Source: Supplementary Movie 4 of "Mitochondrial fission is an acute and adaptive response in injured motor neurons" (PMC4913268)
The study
The authors made transgenic mice in which nerve injury switches on, through Atf3 regulatory sequences, both a mitochondria-targeted GFP and cre recombinase. Crossing them with floxed Drp1 mice (Drp1 CKO) removes Drp1, a protein needed for mitochondrial fission, from injured neurons. They cut the sciatic nerve and study mitochondria and neurons afterwards.

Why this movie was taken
It is one of four movies comparing mitochondria in axons with and without Drp1 at 3 and 7 days after injury. This one shows the injured sciatic nerve of an anaesthetised living Drp1 CKO mouse at 7 days. Green is GFP in mitochondria of injured neurons. Single panel, one confocal focal plane, ×60 water-immersion objective; one image every 5 s, 200 images (about 16.6 min). No scale bar or clock is visible in the frames checked, and the direction of the cell body is not stated.

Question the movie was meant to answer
What are the shape and length of the labelled mitochondria in these axons, and do they move, how many and how fast?

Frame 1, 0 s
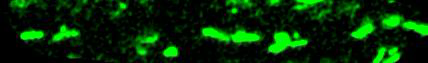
These are axons of injured motor neurons in a living sciatic nerve, seven days after it was cut. Injury has switched on the Atf3 sequences, so the neurons fill their mitochondria with GFP and make the cre meant to delete Drp1; the GFP reports that response, not Drp1 loss itself. Normally, Drp1 assembles around the outer mitochondrial membrane and constricts it, balancing fusion and keeping mitochondria small enough to haul. Kinesin carries them along microtubules toward the axon tip, dynein back toward the cell body, while many stay docked where ATP and calcium buffering are needed. The movie asks whether mitochondria that cannot divide can still travel, which a damaged neuron probably needs to supply its stump and regrowth.

At this moment the labelled mitochondria are stout rods and irregular clumps, strung in a loose row along what is probably one axon, with stretches between them that hold little signal. Two rods lie nearly end to end, and one clump has side projections; it could be a single misshapen mitochondrion or several pressed together. None forms a long continuous thread, although one focal plane can cut lengths short and bright signal can thicken outlines. Fainter patches alongside probably belong to out-of-focus mitochondria. Movement cannot be judged yet.

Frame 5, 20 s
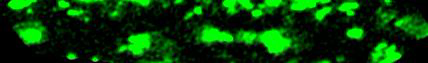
Most mitochondria in these axons stay where they were, as docked organelles would, while the living nerve shifts slightly through the focal plane, probably with breathing or pulse. The irregular clump keeps its place and briefly recovers its projections before broadening, and its neighbours blur or dim at the same moment. That is better explained by a change in depth than by swelling, fusion or fission within seconds. The faint patches beside the small compact body in mid-row sharpened into two stout, side-by-side bodies within 5 s, supporting the earlier reading that they lay out of focus.

One candidate traveller is the slender, branched mitochondrion near one end of the row. It vanishes from its first position as a thin, elongated one appears nearer that cluster, then disappears within another 5 s. Motor-driven transport could explain this, but so could two stationary mitochondria crossing the focal plane. No sustained run is established yet, and the absence of one over 20 s cannot be blamed on Drp1 loss.

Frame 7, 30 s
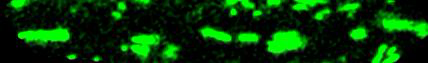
Motors are probably sliding one mitochondrion past another while the axons settle back into the focal plane. The docked mitochondrion at one end of the row, broadened at 20 s, becomes a profile several times longer than wide by 30 s: one end stays put while the other advances along the axon by nearly a rod's length. Growth or fusion that fast is unlikely, so a second mitochondrion emerging from behind the docked one fits best, although a tilted mitochondrion coming into the plane lengthwise could look similar. So single frames can misstate a mitochondrion's true length, which matters when asking whether Drp1 loss lengthens them.

The end-to-end rods touch at 25 s and are apart at 30 s, while the irregular clump is broadened toward them at 25 s and on its other side at 30 s. A mitochondrion passing along the rods into the clump would explain both changes. The rods already looked separate at the start, so this is weak evidence for fission. One nearby cluster now separates into two bodies lying side by side, so at least some clumps are several mitochondria packed together. Small mitochondria alongside appear and vanish without a traceable path.

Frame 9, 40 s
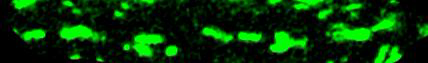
At least one mitochondrion in these axons now seems to travel. The profile that lengthened so quickly at the end of the row resolves into two bodies by 35 s. One stays in place while the other moves farther along the axon by 40 s, widening the gap, as expected of a mitochondrion sliding past a docked one. The nearby end-to-end rods barely shift, so motion of the whole nerve cannot explain the separation. Fission is possible, but overlap fits better because the compact body was there before the long profile. Motors probably pull the mover along microtubules.

Toward the other end, a second mitochondrion probably travels the same way. The broadened clump narrows to its usual outline as a diffuse patch appears beyond it at 35 s, and by 40 s a diffuse body meets the near side of the solitary compact mitochondrion that lies farther along the row. Beyond that one, a long profile shifts toward the clump from 30 to 35 s, so traffic may run both ways, but images 5 s apart leave identities uncertain. If Drp1 is absent here, transport has not stopped entirely. Without the cell body's direction, neither kinesin nor dynein can be assigned.

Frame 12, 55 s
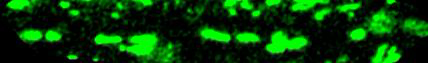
Motors are now carrying a mitochondrion along this axon in a sustained run. The rod that slid away from its docked neighbour keeps going the same way for 15 s, its trailing end advancing by about its own length in uneven steps until it nears the side-by-side pair. The end-to-end rods stay put, so nerve drift cannot explain it. If Drp1 is gone here, motors can still haul a stout mitochondrion.

At 45 s the traveller has a thin leading tip that is gone by 50 s, as the lower member of the pair lengthens. A slender mitochondrion overtaking it, tilt or fission could each explain this.

A second body appears behind the docked one, merges with its outline, and emerges ahead by 55 s. This repeat strengthens the passing explanation over fission.

Beyond the irregular clump, the diffuse body that met the solitary mitochondrion probably passes it the same way: a long profile stretches beyond it at 45 s, stands past it at 50 s, then blurs out of focus. A small, sharp body on the clump side of the solitary mitochondrion at 50 s is gone by 55 s, when the clump's arm on that side thickens, so another mitochondrion probably moves the opposite way.

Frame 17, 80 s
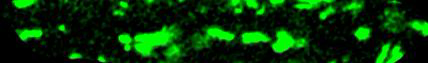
Motors are now moving mitochondria both ways along this axon. The follower that emerged ahead of the docked mitochondrion repeats the leader's run: it starts slowly, makes its longest step between 60 and 65 s, then slows as it nears the side-by-side pair, where the leader has already merged into their outline. Crowding, local docking or motor release could explain the slowdown. By 80 s a diffuse extension reaches out of the pair's other side, probably the leader going on.

Another mitochondrion probably runs the opposite way. A profile reaches from the irregular clump toward the end-to-end rods at 65 s, bridges them at 70 s, lies beneath the rod next to the pair at 75 s, then is lost near a faint patch between that rod and the pair. The rods reappear separate at 80 s, so passing explains this brief joining better than fusion then fission; their earlier contact may have been similar.

Beyond the solitary compact mitochondrion, which stays put, a diffuse body sharpens, shifts away and fades by 70 s, so transport and depth change remain entangled there.

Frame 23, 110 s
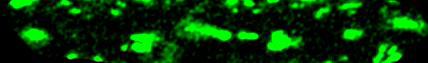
Motors now carry a mitochondrion along this axon in the direction opposite to the leader and follower, in the clearest such run so far. A rod emerges from the side-by-side pair at 95 s and is clear of it at 100 s. It takes a much longer step by 105 s and is gone at 110 s, as the docked end mitochondrion broadens, probably by overlap. It may be the traveller that passed the end-to-end rods at 75 s, or the follower reversing, since the pair hides identities. A faint patch already on its path makes the 105 s match probable, not certain.

The pair is not a lasting block: a diffuse body leaves its other side after 85 s and reaches the nearer end-to-end rod by 105 s. Their joined profile is about twice the rod's length, but its blurred part suggests contact or overlap at different depths, not proven fusion.

Beyond the irregular clump, a faint streak seems to pass the solitary compact mitochondrion by 100 s, though depth change could mimic this.

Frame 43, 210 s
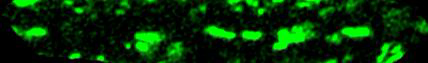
Motors carry a mitochondrion past several docked neighbours; its nearly continuous path onward from the side-by-side pair suggests it is the leader itself. The diffuse body that reached the nearer end-to-end rod bridges both rods by 125 s, lengthens the farther one, next to the clump, by 145 s as the nearer regains its usual outline, and reaches the irregular clump by 150 s. The joined profile then barely changes until 185 s; crowding or brief tethering could stall the motors. By 195 s both rods are separate and short and the clump extends beyond its old far edge, probably because the traveller has moved into it. Passing explains the joined profile better than fusion followed by fission.

The solitary mitochondrion lengthens by about half between 105 and 200 s: its far end stays put while the end facing the clump shifts outward. The change begins just after the faint streak passed. Later a body beyond it joins its outline by 160 s as a tapering projection that is gone by 195 s. Persistent overlap, tilt or fusion could each explain the added length. The small body beside it at 210 s could have emerged from it or come from the clump.

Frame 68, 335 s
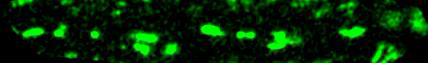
Motors carry two mitochondria in the same direction, at opposite ends of the visible axon. The leader probably waits in the irregular clump until 250 s, about 100 s after reaching it, while the clump's diffuse extension creeps outward. It is clear of the clump by 255 s, lies against the near side of the solitary mitochondrion from 265 to 280 s, protrudes from its far side at 295 s and lies beyond it by 300 s. The clump looks like a stopping place, not a dead end. The solitary mitochondrion regains a single outline, so passing fits better than lasting fusion with the leader, although it stays about one and a half times its opening length.

The second run is clearer. A mitochondrion appears behind the docked end mitochondrion at 265 s, stands clear ahead by 280 s and advances about half a rod's length per 5 s, reaching the side-by-side pair by 305 s. It emerges from the pair at 320 s and overlaps the nearer end-to-end rod by 330 s, so the pair did not stall it. A small body probably runs the opposite way, from ahead of the pair at 305 s to the docked mitochondrion by 315 s.

The farther end-to-end rod becomes two-lobed with a thin waist at 335 s. Constriction, a focal shift or two abutting mitochondria could explain this; it has not divided.

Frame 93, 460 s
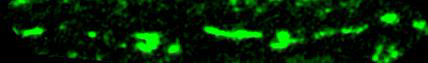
Motors carry the same mitochondrion on through the rest of the visible axon. From the nearer end-to-end rod it bridges both rods at 350 s, reaches the irregular clump by 360 s, bulges from the clump's far side at 370 to 380 s, slides over the solitary mitochondrion at 390 to 400 s and leaves view by about 415 s. It has crossed the whole visible row in roughly 150 s at a fairly even pace. The farther rod's waist is gone without division, so a constriction is not supported.

The solitary mitochondrion behaves differently: its far end stays put while the end facing the clump creeps outward from 375 to 440 s, nearly doubling its length as it thins. Motors may be drawing a tubule out of a tethered mitochondrion, as KIF5B does in other cells (PMC7478960), though a slender partner sliding out could look similar. From 445 s a gap leaves a slender piece on the clump side. It may hide a very thin link or lie between two focal depths, so it does not prove fission.

A rod ahead of the docked end mitochondrion at 420 s reaches the pair by 430 s, lingers, and leaves for the nearer rod by 450 to 455 s. At 460 s the end-to-end rods form one long profile, probably as it passes; earlier joins came apart, so fusion remains unproven.

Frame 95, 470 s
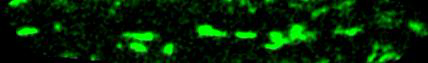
Motors probably carry two mitochondria in close succession along this axon, both in the leader's direction. The first resolves the joined rods at 460 s: by 465 s both end-to-end rods are short and separate, while the irregular clump broadens on its near side. By 470 s the clump has its usual shape and a bulky body sits just beyond it. Passing explains this better than fusion followed by fission, and the clump does not stall this traveller as it did an earlier one. Each step exceeds a rod's length in 5 s.

The second probably leaves the side-by-side pair, whose joined outline opens into two bodies as an extra body appears beyond it at 465 s. That body is gone at 470 s, when the nearer end-to-end rod thickens. The small body beside its path stays put.

The tubule near the solitary mitochondrion blurs and is lost. Defocus, retraction or separation could each explain that, so fission remains unproven.

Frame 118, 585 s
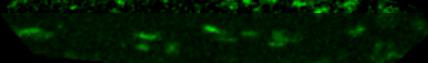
Motors keep delivering mitochondria in the leader's direction past the same docked neighbours. The bulky traveller slides over the solitary mitochondrion at 475 to 480 s and has left it by 485 s. The second follows closely: it thickens the farther end-to-end rod at 475 s, stands beyond the clump at 485 s and broadens the solitary mitochondrion at 490 s, which is a short rod again by 510 s. Another small body leaves the pair for the nearer rod at 490 to 500 s, and a further one runs from just ahead of the docked end mitochondrion at 540 s to beyond the pair at 565 s.

The slender piece that parted from the solitary mitochondrion may have survived. The clump's arm brightens on the solitary side from 475 to 495 s, a thin process then projects from its opposite side at 500 to 515 s, and a slender body lies beneath the farther rod by 535 s and between the two rods by 575 s. One mitochondrion creeping against the leader's direction, about a sixth of a rod's length per 5 s, fits this order, so separation looks likelier than retraction. Its identity through the clump is inferred, and fission cannot be told from two overlapping mitochondria parting. In other cells, thin tubules can be shed by force-driven fission, but that process involves Drp1 (PMC10998583).

The sharp-edged dimming at 585 s is an imaging change, not mitochondrial loss.

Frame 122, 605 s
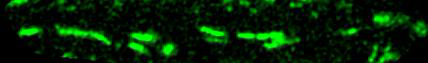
Motors are now hauling the longest mitochondrion yet seen travelling clearly in this axon, in the leader's direction. The faint extension ahead of the docked end mitochondrion grows into a kinked profile from 590 to 595 s, then stands clear by 600 s at more than twice the docked one's length. Its trailing end also advances by 605 s, so the whole body is moving, not just a tubule being drawn out. It bends as it nears the side-by-side pair and covers roughly half a rod's length per 5 s, slower than the 470 s travellers. Drp1 loss would be expected to favour such length, but the notches in its outline also allow two mitochondria travelling end to end.

Another probable traveller lies on the near side of the farther end-to-end rod at 595 s and between it and the clump by 605 s, though emergence from the clump is possible. The clump itself resolves into two stacked bodies at 600 s, supporting several packed mitochondria.

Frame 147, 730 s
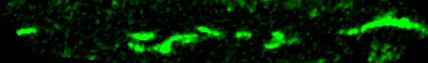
Motors restart the long mitochondrion after a stall of about 85 s. It reaches the side-by-side pair by 620 s, and its trailing end then barely moves until 705 s, while its front overlaps the pair's lower member. The trailing end advances at 710 and 715 s, the front emerges past the small body at 720 s, and by 730 s a bent profile stretches toward the nearer end-to-end rod. That sequence fits one traveller released in the leader's direction, perhaps from tethering or crowding. Traffic elsewhere had not stopped: the smaller traveller near the farther rod appears beyond the clump at 610 s and overlaps the solitary mitochondrion at 620 s. The slender, creeping mitochondrion lies beneath the nearer rod by 615 s, stays there until about 715 s, then is lost beside the bent profile, which it may partly thicken.

From beyond the solitary mitochondrion, another long mitochondrion comes into view at 720 s and moves toward the clump, against the leader's direction. By 730 s it forms an arched profile more than two rods long. Its leading end advances nearly a rod's length per 5 s, far too fast for growth. Drp1 loss could favour such length, but several abutting mitochondria remain possible. The other docked mitochondria hold their places, and the clump returns to two stacked bodies.

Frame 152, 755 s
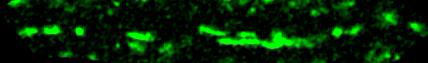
Motors are hauling a mitochondrion a little over two rods long against the leader's direction, the clearest long-distance run of that kind yet. The arched profile straightens and moves past the solitary mitochondrion by 740 s, reaches the irregular clump by 745 s and lies beneath the farther end-to-end rod by 750 s. It keeps its length through most of the run and advances roughly one to one and a half rod lengths per 5 s. Moving as one body makes a chain of abutting mitochondria less likely. If Drp1 is gone here, unusual length does not prevent fast transport.

The released traveller probably continues the other way, thinning beneath the end-to-end rods at 740 s and meeting the long one near the clump. The faint extension beyond the clump at 755 s may be it, suggesting they passed on separate tracks. A slender body left between the pair and the nearer rod at 745 to 750 s may be the creeping mitochondrion.

The solitary mitochondrion reappears as one short rod at 745 s, after the long one has passed, and a compact body lies against its near side at 750 and 755 s. A second mitochondrion following the long one explains this best, although stretching or fission is possible. Another traveller probably emerges ahead of the docked end mitochondrion.

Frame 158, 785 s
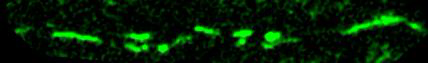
Motors carry the long mitochondrion almost the whole length of the visible axon, still against the leader's direction. It slides beneath the nearer end-to-end rod, past the side-by-side pair at 770 to 775 s, and nears the docked end mitochondrion by 785 s. It typically covers a rod's length or more per 5 s without the long stall seen earlier at this pair. The pair and small body reappear in place, so passing explains the brief joining. Standing clear, it measures just over two rods.

A compact mitochondrion probably crosses the other way, emerging beyond the pair's upper member at 770 s, so opposing traffic need not block.

The compact body beside the solitary mitochondrion follows the long one against the leader's direction: it moves toward the clump from 760 s, joins it by 775 s and emerges on its other side at 780 s, beneath the farther rod by 785 s. Meanwhile a long profile, probably the released traveller, overlies the solitary mitochondrion and advances in the leader's direction, so the docked one cannot be seen separately for the moment.

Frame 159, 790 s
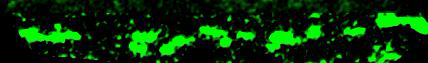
Motors keep the long mitochondrion moving against the leader's direction as it reaches the docked end mitochondrion. Its trailing end advances by roughly a rod's length in 5 s, and its front now joins the docked one's outline; earlier joins here came apart, so overlap is likelier than fusion. Every mitochondrion thickens and brightens at once, an imaging change rather than swelling, so widths and narrow gaps are unreliable here.

The compact body beneath the farther end-to-end rod probably moves the same way, since a similar one now lies beneath the nearer rod. That fits it being the body that left the solitary mitochondrion's side.

Beyond the clump, the solitary mitochondrion shows again as a short body in its old place, while the long profile lies farther on in the leader's direction. A traveller passing a docked mitochondrion explains this better than fission. Another body between the solitary mitochondrion and the clump may be moving outward.

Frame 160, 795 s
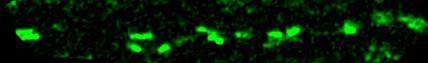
Motors probably carry the long mitochondrion over the docked end mitochondrion and toward the edge of view, completing its run against the leader's direction. Its trailing portion, which stretched well over a rod's length beyond the docked one at 790 s, is gone, leaving a short outline of two closely stacked bodies. That probably means its rear overlaps the docked mitochondrion while its front leaves view or focus; rapid separation argues against stable fusion. The general thickening has also reversed, confirming that it was an imaging change.

The compact body beneath the nearer end-to-end rod shifts only slightly the same way and now abuts it, so it may have slowed there.

The body between the solitary mitochondrion and the clump is gone, as the solitary one becomes rounder and relatively bright in the same place. That body probably moved outward onto it. A distinct rod at the clump's outward edge may be another traveller, although the first body turning back cannot be excluded. Beyond the solitary mitochondrion the long profile dims to diffuse patches, so defocus hides whether it advanced.

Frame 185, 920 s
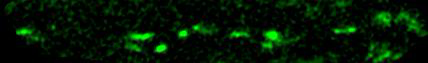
Motors drive two compact mitochondria past each other at the side-by-side pair. One appears ahead of the docked end mitochondrion at 805 s and travels in the leader's direction, reaching the pair by 825 s, leaving its upper member at 835 to 840 s, passing the end-to-end rods by 850 s and the clump by 860 s, and overlying the solitary mitochondrion at 865 s. The other, beneath the nearer end-to-end rod, waits until about 815 s, then moves against the leader's direction. It reaches the small body by 835 s, clears the pair past its lower member by 860 s and merges with the docked end mitochondrion at 885 s. Their paths on opposite sides of the pair support separate tracks, although they exchange places within two images. The long mitochondrion has probably left view, and the docked end mitochondrion is again a single short rod by 805 s, which argues against lasting fusion.

The end-to-end rods bridge at 880 s and part by 895 s, as the clump broadens, and a round body appears beyond it at 900 s, again fitting passage. A compact body then leaves the pair at 915 to 920 s. At 920 s the solitary mitochondrion is slender and two-lobed; tilt, stretching or an arriving partner could explain that, and it shows no proven fission.

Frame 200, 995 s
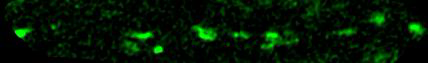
Motors keep delivering mitochondria to the same docked stations as recording ends. The compact body between the small body and the nearer end-to-end rod reaches that rod in the leader's direction by 925 s, stays at its near end until about 970 s, then shifts partway along it. A second compact body arrives at the same place at 950 to 955 s, so the kinked, broad outline at 995 s may contain both. Tethering or crowding could explain the pause; earlier joins here came apart, so overlap is likelier than fusion.

Another traveller probably swells the docked end mitochondrion at 960 s, stands clear ahead at 970 s and enlarges the pair's lower member by 980 s, about three rod lengths in 10 s. It probably overlaps the small body at 985 s and lies beyond it at 990 s. The solitary mitochondrion's two lobes become one slender profile by 930 s, with no division.

Overall, most labelled mitochondria are short rods that stay docked, while a minority travel both ways and a few are about twice as long. If Drp1 is gone, neither marked lengthening nor arrested transport is universal here; judging Drp1's effect needs the control axons, and true speed needs a scale.

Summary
Injured motor neurons keep most axonal mitochondria docked while motors haul a minority between and past them. Atf3-driven GFP reports the injury response; Drp1 deletion is intended but not shown. At 0 s the labelled mitochondria are mostly stout rods and clumps. From 25 s a leader slides off a docked neighbour and probably crosses almost the whole visible axon by about 310 s, after waiting some 100 s at the irregular clump (150-250 s); a rod runs back at 95-110 s. A second mitochondrion crosses the whole view the same way in about 150 s (265-415 s), and others follow at 415-485 and 535-620 s. The solitary mitochondrion stretches from 375 s, and a slender piece parts from it at 445 s and probably creeps slowly against the leader's direction. A long mitochondrion advances from 590 s, stalls at the side-by-side pair from 620 to 705 s, then restarts. Another, over two rods long, crosses the view against the leader's direction at 720-800 s. Two compact ones pass each other at the pair near 835-840 s. Joined outlines repeatedly came apart, so passing explains them better than fusion then fission. At 995 s the same stations remain occupied; the weaker signal could reflect bleaching or defocus, not mitochondrial loss.

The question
The movie answers this partly. Most labelled mitochondria are short rods or packed clumps (0, 470 s); two long travellers measure about two to two and a half rod lengths (605, 785 s). They do move, both ways: eight runs are fairly traceable (25-310, 265-415, 415-485, 535-620, 590-800, 720-800, 750-885, 805-870 s), with several other probable passages, more of them in the leader's direction than against it. At least five or six stations in the row stay occupied, so movers are a minority at any moment, but overlap prevents an exact count. Speeds range from stalled or creeping (about a sixth of a rod's length per 5 s) through about half a rod (265-415 s) to one or one and a half rods per 5 s (735-750, 805-870 s). In the paper's matching 7-day movie of mice that keep Drp1, the axon is crowded with short, overlapping mitochondria and compact ones also travel, so movement itself is not special to Drp1 loss. Without a scale or cell-body direction, absolute speed and polarity remain unknown, and one axon per condition cannot establish Drp1's effect.

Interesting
First, travellers pause at docked groups (150-250, 620-705, 790-815, 925-970 s), yet others pass the same places without stalling. These sites could be tethering or local-demand zones, or simply crowded. Pausing is fairly secure, its cause uncertain. In other neurons syntaphilin anchors axonal mitochondria (PMC4930613); imaging microtubules and calcium while perturbing syntaphilin could test it.

Second, the long mitochondrion passed docked bodies and probably opposing traffic (740-785 s), and two compact ones passed on opposite sides of the pair (825-860 s). Great length may therefore not limit transport, perhaps because separate microtubule tracks are available. The runs are clear, the separate tracks a guess; fast volumetric imaging with labelled microtubules, in Drp1-verified axons, would test it.

Third, a slender piece separated from the solitary mitochondrion after it stretched (375-445 s), and a similar body then appeared in turn at the clump (475-515 s) and beneath the end-to-end rods (535-715 s). This might be motor-drawn tubulation followed by division despite Drp1 deletion, or with residual Drp1, or two overlapping mitochondria parting. Separation is probable, division unproven. Tubules shed under tension in other cells involve Drp1 (PMC10998583). Photoactivating one mitochondrion's matrix would show continuity, membrane-specific labels would show division, and Drp1 staining would check deletion.

